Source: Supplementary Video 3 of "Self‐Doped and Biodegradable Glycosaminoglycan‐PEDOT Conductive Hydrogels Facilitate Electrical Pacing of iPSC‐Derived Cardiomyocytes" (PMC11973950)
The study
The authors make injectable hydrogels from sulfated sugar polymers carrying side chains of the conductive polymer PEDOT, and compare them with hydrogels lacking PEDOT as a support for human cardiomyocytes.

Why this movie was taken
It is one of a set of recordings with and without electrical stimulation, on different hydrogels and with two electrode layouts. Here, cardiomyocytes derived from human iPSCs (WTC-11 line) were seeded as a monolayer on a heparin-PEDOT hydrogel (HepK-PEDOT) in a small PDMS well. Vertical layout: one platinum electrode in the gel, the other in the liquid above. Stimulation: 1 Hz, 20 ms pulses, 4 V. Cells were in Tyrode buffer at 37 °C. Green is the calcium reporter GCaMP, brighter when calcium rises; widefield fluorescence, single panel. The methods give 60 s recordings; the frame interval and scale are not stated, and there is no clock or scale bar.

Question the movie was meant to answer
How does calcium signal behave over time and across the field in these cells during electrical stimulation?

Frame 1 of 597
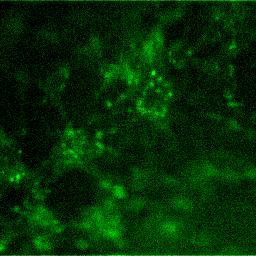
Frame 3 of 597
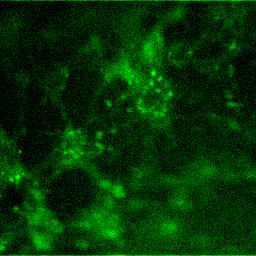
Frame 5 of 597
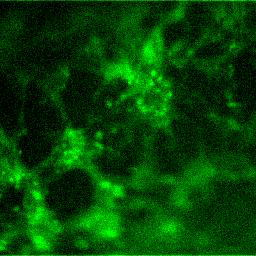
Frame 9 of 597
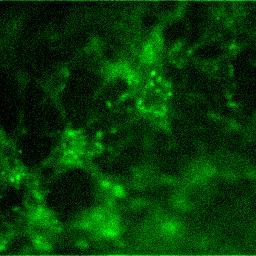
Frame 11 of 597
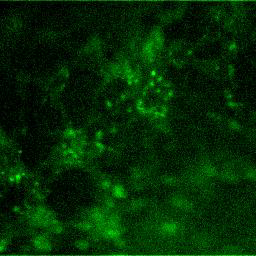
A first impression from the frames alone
Calcium transients keep narrowing during one minute of fixed-rate pacing, with amplitude and rhythm held. The notes measured width at half height falling from about 5.9 to 5.0 frames, and the last fall before each new beat shrinking from about 8% to 3% of the swing, with no change in rise per beat. The sheets fit this: frames 18, 188, 358 and 528 fall at the same point late in the plateau, and the cells look progressively less filled, although background fading contributes. Unstimulated transients in this field are about 9 frames wide, so the cells may still be relaxing toward a new steady state after a rate step. Candidate causes are action potential shortening, faster SERCA uptake, stronger exchanger clearance, or a slow change in the bath (4 V at platinum could drive electrolysis and shift pH). An unchanged amplitude argues against simple store depletion. Reporter kinetics alone should not drift within a minute, unless temperature or pH drifts.

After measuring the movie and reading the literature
Paced heart-cell calcium pulses shorten over one minute
In this recording of lab-grown human heart cells driven at one beat per second, each calcium pulse ends progressively earlier over about a minute while its rise and height hold, probably because the cells are still settling to a faster rhythm, although one unpaced recording drifts in a similar way.

What cannot be tested comes first. There is no voltage signal, no pacing onset or offset, no bath pH or temperature and no light-only control, so the cause is inferred. One available control also goes against a pacing-specific cause: unpaced Video 2 narrows too, with a time constant of 365 +- 135 frames.

The observation itself holds. Over 59 beats the calcium transient narrows by 12.4% along a saturating exponential, tau 404 +- 31 frames, about 40 s if stimulation is truly 1 Hz. Rise time is unchanged and amplitude is kept. The last fall before each beat shrinks from 7.0% to 2.7% of the swing. The plateau ends earlier by about 0.8 frame while the 80-20% fall does not speed up. Narrowing occurs in 634 of 639 responding blocks and is unrelated to local fading. It survives in unclipped pixels, and no monotone display curve reproduces it.

It occurs in 3 of 4 paced movies: this one, Video 1 (-11.2%) and Video 11 (-9.5%), with time constants of 36-40 s; Video 7 shows none. Of two unpaced movies, Video 4, the same field as this one (r = 0.92), narrows by only 2.1% with no saturating curve. Video 2 narrows by 3-11% depending on pixels, but it is heavily clipped and loses amplitude. Both unpaced movies carry their small or large change mainly in the plateau, so that signature is not specific to pacing.

I favour slow rate adaptation after a step from about 21 to 60 beats per minute, at about 50%. Widths of 9.2, then 5.8, then 5.1 frames in one field fit it, and voltage was raised stepwise to capture before 60 s recordings, after baselines. Light exposure or bleaching is the main rival, about 30%: all movies fade, and in this one fading is nearly as fast as narrowing. Against it, Videos 4 and 11 fade equally (19% and 18%) but narrow by 2% and 9.5%, and Video 7 fades 34% without narrowing. Electrolysis is less likely, because 2, 4 and 5 V give similar courses and 6 V none. Faster calcium removal alone does not fit an unshortened fall, within the limits of 0.1 s sampling and GCaMP kinetics.

The paper reports shorter transients at 1 Hz than at baseline, pooled per recording (Figure 4i-l), but I found no change within a recording. The nearest known result is accommodation of adult human action potentials, with time constants of 165-284 s (PMC3102752). What remains new is the roughly 40 s calcium time course in these cells: a modest new case of a known kind, if rate adaptation is right.

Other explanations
1) Light exposure, bleaching (including loss of indicator buffering) or warming at the start of recording, about 30%. For: Video 2 narrows unpaced, tau 365 +- 135 frames; Video 4 narrows 2%; all six movies fade 18-55%; in this movie the fading tau (294 +- 9) is the same order as the narrowing tau (404 +- 31). Against: Video 4 fades 19% with 2% narrowing while Video 11 fades 18% with 9.5%; Video 7 fades 34% with no narrowing; Video 1 fading is linear (tau 2196 +- 2442) while its narrowing is exponential; within this movie narrowing is unrelated to local fading (r = 0.13); amplitude does not fall here.
2) Electrolysis or pH shift at platinum, about 8%. For: pH unmeasured, possible in a small well. Against: similar tau at 2, 4 and 5 V, none at 6 V (4 paced movies, different cells and gels), no strong spatial gradient.
3) Faster SERCA or exchanger clearance as sole cause, about 7%. Against: 80-20% fall does not shorten in Videos 3 and 1 and barely changes in Video 11 (-0.04 frame/min). Sampling at 0.1 s, GCaMP off-kinetics and incomplete decay limit this test.
4) Clipping, display scaling or background, under 4% here. For Video 2 clipping remains a real possibility.
5) Aliasing, under 1%.

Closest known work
PMC3102752 (opened), O'Hara 2011: nearest. States that the time course of human APD response to abrupt rate change was shown by Franz and simulated by Pueyo; single-exponential taus of 165-284 s after acceleration. Same: slow exponential shortening at a new fixed rate. Differs: adult human tissue and model, voltage not calcium, larger tau, faster rates.
PMC5575076 (opened): hiPSC-CM field potential duration about 25% shorter at 2.5 than 1 Hz; passages read give values per rate, not the approach to them.
PMC10452762 (opened): model of human myocyte rate dependence of APD and calcium; no matching within-minute measurement in passages read.
PMC5832261 (opened): model of short-term APD memory; cites Watanabe and Koller on memory and accommodation.
PMC5673656 (opened): search terms matched nothing.
PMC8260473 and PMC9368200: seen in search results only.
What is left as new: the roughly 40 s course of calcium-plateau shortening in these hiPSC-CM recordings.

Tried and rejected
Rejected for this movie: aliasing (period locked at 10.00 frames); saturation and black clipping (unclipped pixels give the same slope); nonlinear display (monotone remap fails); lateral drift; a subset of regions (634 of 639 blocks narrow); faster decay.
Dropped: back-extrapolating the exponential to pacing onset (a fast phase would make it unreliable); explaining unpaced width by cycle length (r = +0.47 in Video 4, -0.47 in Video 2, inconsistent).
Came out against my reading: Video 2 unpaced is exponential with the same tau as Video 1 and the same plateau signature; Video 7 paced does not narrow; fading and narrowing taus are of similar order in this movie. Video 2 is weakened as a control, not dismissed: up to 57% black pixels in dim regions, 55% fade, amplitude -10%, fall also shortens.

